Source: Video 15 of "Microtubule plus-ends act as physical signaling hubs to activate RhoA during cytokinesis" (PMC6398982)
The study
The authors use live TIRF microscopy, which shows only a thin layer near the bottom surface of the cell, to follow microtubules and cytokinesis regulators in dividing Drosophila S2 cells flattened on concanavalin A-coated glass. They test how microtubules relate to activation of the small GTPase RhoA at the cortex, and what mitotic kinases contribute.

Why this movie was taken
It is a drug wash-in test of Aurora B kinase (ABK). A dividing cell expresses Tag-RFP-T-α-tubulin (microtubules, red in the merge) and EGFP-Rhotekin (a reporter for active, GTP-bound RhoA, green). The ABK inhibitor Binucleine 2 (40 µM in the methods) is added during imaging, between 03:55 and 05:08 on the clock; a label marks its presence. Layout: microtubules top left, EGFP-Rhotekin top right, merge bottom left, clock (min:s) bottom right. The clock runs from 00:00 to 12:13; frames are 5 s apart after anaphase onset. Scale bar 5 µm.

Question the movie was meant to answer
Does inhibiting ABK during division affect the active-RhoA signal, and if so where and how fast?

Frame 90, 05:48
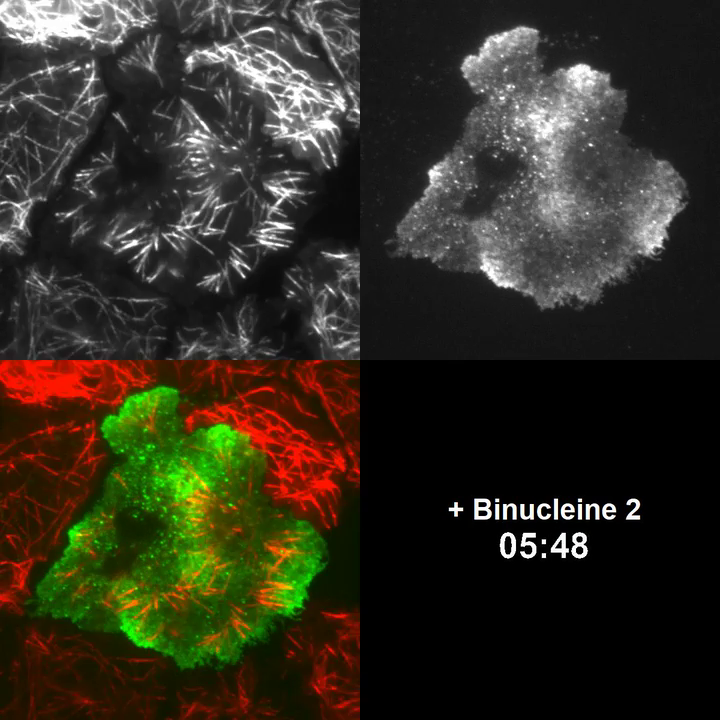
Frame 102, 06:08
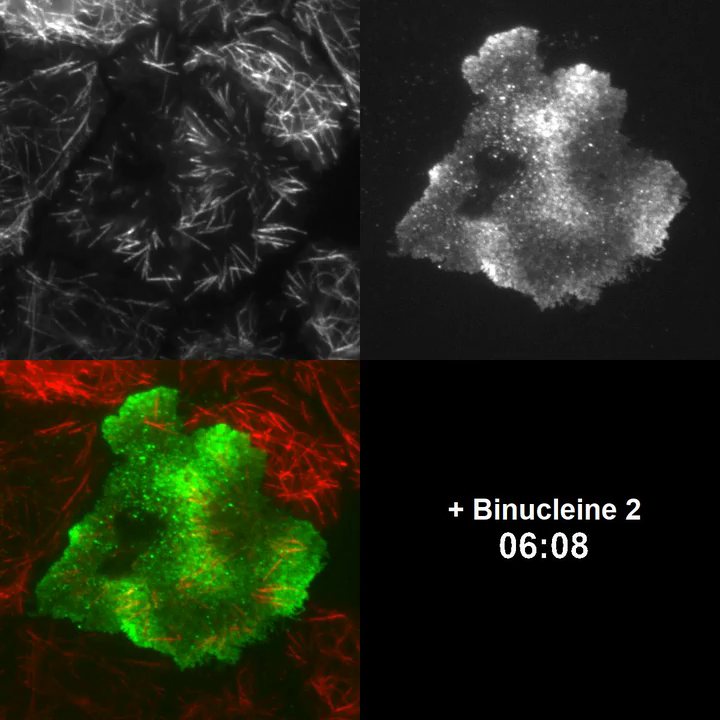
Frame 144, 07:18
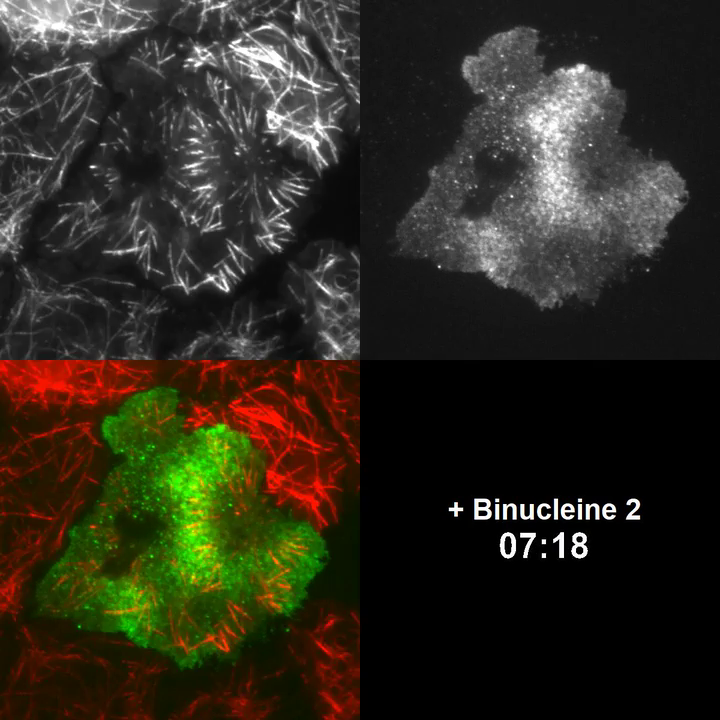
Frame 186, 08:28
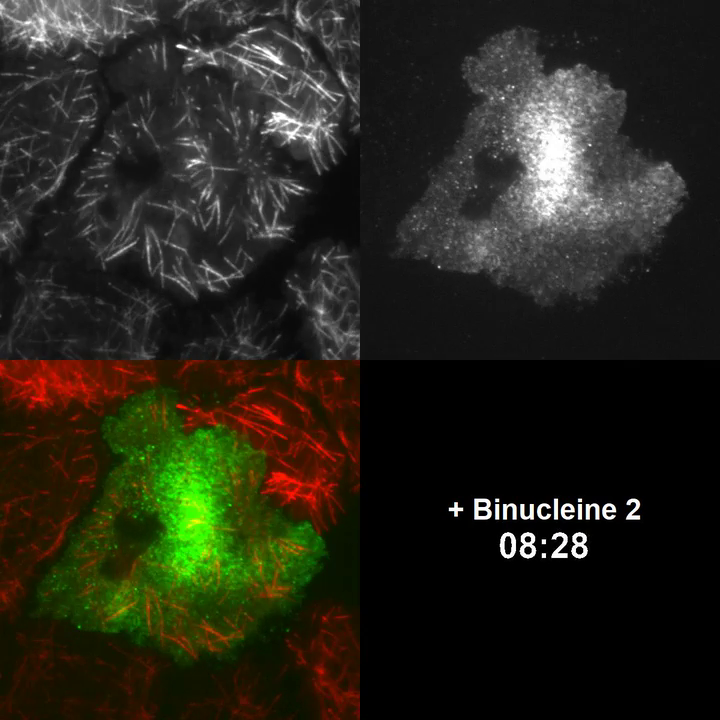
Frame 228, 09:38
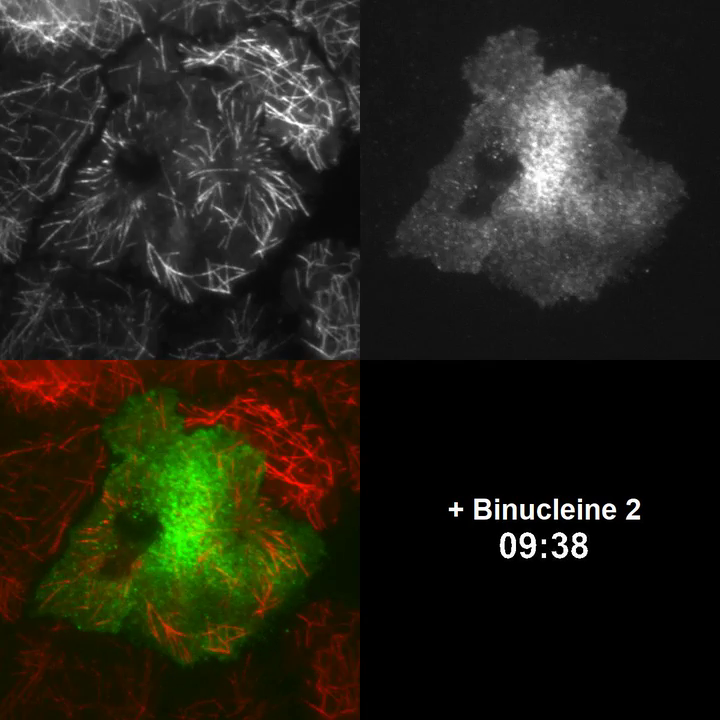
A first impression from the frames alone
Under Binucleine 2 the two RhoA zones change in opposite directions: the margins lose active RhoA while the equator gains it for minutes. Seen: from about 06:08 Rhotekin falls at the upper-left lobe, then the side margin, then the lower-margin patch. Over the same period the equatorial band becomes continuous and intense, holds until about 09:20, and only then declines. Bleaching or a focus change cannot easily produce opposite trends in one cell. Inference: RhoA may be held active by two pools, a labile Aurora B-dependent pool at single-aster microtubule tips and a more stable equatorial pool (midzone-held centralspindlin, Pebble or RhoA feedback). Regulators released from the tips might also feed the equator, so that blocking the kinase first strengthens the band. Normal late-anaphase patterning could give the same order.

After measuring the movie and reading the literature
Edge RhoA fades while equator brightens, drug-free too
After an Aurora B inhibitor is washed in, two of two filmed fly cells lose active RhoA at their edges while the middle brightens for minutes and then fades, but one of two untreated cells begins the same edge-to-middle switch, so the brightening cannot be credited to the drug.

No vehicle wash-in is published, so drug and normal timing cannot be fully separated here. That limits everything below.

A dividing fly cell tells its cortex where to pinch by switching on RhoA. In these flattened S2 cells RhoA is activated where single astral microtubule tips touch the margin and in a band over the midzone. The first reader saw these zones move in opposite directions after Aurora B was inhibited, and suggested that margin loss might feed the equator.

The opposite trends are real. In Video 15 the margin fell from 88.5 to 35.8 between 5:19 and 9:19 while the equatorial strip rose from 105 to 148, then sank to 80. Difference maps show gain and loss in the same frames. The second Binucleine cell, Video 16, agrees: margin -61%, equator +24%, then -69%. That is 2 of 2 drug cells. Two margin regions had peaked before the drug, and up to 19% of equator pixels were clipped, so the plateau is partly a display ceiling.

Untreated cells speak against a drug cause, but are split 1 of 2. In Video 7, over 5:18-6:37, the margin fell 24.5% and the equator rose 32%; Video 15 gave 24% and 14% over the same interval, in every one of 108 measurement variants the same signs. In Video 8 edge and equator fell together with the whole cell. The reader's refutation condition is therefore met in one untreated cell, for the early phase only: Video 7 ends at 7:13. By inferred anaphase onset the drug cell may have switched about a minute sooner than Video 7, though later than Video 8's band.

A drug contribution is likely late. Equator/cell fell from 2.3 to 1.7 and from 2.6 to 1.25 in the drug cells, less in Video 8 (2.1 to 1.8). Absolute fading is not evidence, because Video 8's equator fell 55% with bleaching.

Feeding of the equator is untested and disfavoured. In Video 11, one cell, tip MKLP1 fell threefold under drug while the midzone mean stayed flat; Pebble was not imaged there.

The paper already reports two decay times, about 3 min at tips and 6.5 min at the midzone, and the untreated edge-to-equator switch (Fig. 2D; Fig. 6). EB1 depletion separates the two RhoA zones. It does not remark on the rise under drug. In HeLa cells early furrow assembly also survives Aurora B inhibition (PMC8490981).

Seen: opposite trends, with and without drug. Inferred: the rise is normal patterning that inhibition did not promptly block, about 75%. Drug-driven feeding: about 6%. Vehicle wash-ins aligned to anaphase onset would settle it.

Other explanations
1. Drug releases regulators from tips, which feed the equator. The needed tests cannot be run (vehicle wash-in; Pebble with Rhotekin under Binucleine) and the available ones lean against it. For: opposite trends in 2 of 2 drug cells; equator steepest (47 grey/min) at 7:00-8:00 while margins empty. Against: untreated Video 7 gains more at the equator for the same margin loss; in Video 11 (1 cell) tip MKLP1 (brightest 1% of margin) falls 220 -> 69 between 6:22 and 8:23 while the midzone-box mean is flat (74.8 -> 72.6) and its 95th percentile falls (176 -> 155); Rhotekin loss is about twice the gain (weakened by clipping and bleaching). Not excluded: midzone/cell MKLP1 rises slightly because the cell mean falls 51 -> 43. About 6%. 
2. Two pools with different Aurora B dependence. For: tip and midzone loss times differ (paper, 3 versus 6.5 min); EB1 depletion leaves midzone RhoA while tip RhoA is lost (Fig. 5 supplement 1C). Against: different loss times may reflect drug lag, a stable scaffold or normal patterning, and do not show different kinase dependence. Compatible with the best explanation. About 45%. 
3. Patterning only, no drug effect on either zone. For: equal early margin loss with and without drug; late fading partly bleaching. Against: late ratio collapse in 2 of 2 drug cells; the authors' n = 10 + 10. About 15%. 
4. Artefact (bleaching, scaling, focus) for the opposite trends: under 3%.

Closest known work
Nearest: PMC6398982 (source, opened). Same: two-zone loss with two decay times, and edge-to-equator switch in untreated cells. Left over as new: only the unremarked equatorial rise during the first ~3 min of inhibition, which untreated Video 7 also shows. 
PMC8490981 (EMBO Rep 2021, passages opened): in HeLa cells Aurora B inhibition leaves initial actomyosin furrow assembly visibly unperturbed, with RACGAP1 at the midzone, moderately reduced. Same: equatorial assembly survives inhibition. Differs: actin and pERM, not RhoA; inhibition blocks polar clearance, opposite to marginal loss. 
PMC3672163 (PLoS One 2013, passages opened): Aurora B inhibitor added after furrow formation in monopolar HeLa cells stops and reverses the furrow. Same: acute sequential addition. Differs: no edge-versus-equator RhoA time course in passages read. 
PMC2680336, PMC2680334: abstracts only; Polo, not Aurora B. Basant et al. 2015: seen only as a reference, not opened.

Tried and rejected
Panel brightness and tubulin flicker as cause: Rhotekin does not follow. Saturation as cause of the rise: clipping lowers the measured peak. Choice of zones: 108 variants keep every sign in Videos 15, 7 and 16. Mass balance: loss about twice gain, weak evidence because of clipping and bleaching. Midzone MKLP1 gain after drug in Video 11: flat. My first claim that the drug makes marginal loss FASTER: withdrawn, since over 5:18-6:37 loss is equal in drug (-24%) and untreated (-24.5%) cells. Reading late equatorial loss from absolute values: rejected, because untreated Video 8 falls 55% too. The Video 16 jump around wash-in was not used: the gap 4:48-6:30 is unimaged, and my interpolated clock is wrong there (t of 290-420 s means about 6:30-7:00). Aligning by the switch in frame interval suggests anaphase onset near 2:30 on the Video 15 clock and about 1:10-1:40 in the others, so equal clock times are not equal anaphase times; the drug cell would be roughly a minute EARLIER in anaphase than Video 7, which could mean the drug advanced the switch or that cells vary (Video 8's band appears earlier still). Fig. 2D's 9:44 label lies beyond the Video 7 clock, so clock bases may differ. Searches 16, 17, 24, 25, 26, 33, 34 found no paper on a transient equatorial RhoA rise after acute Aurora B inhibition; the index is incomplete.

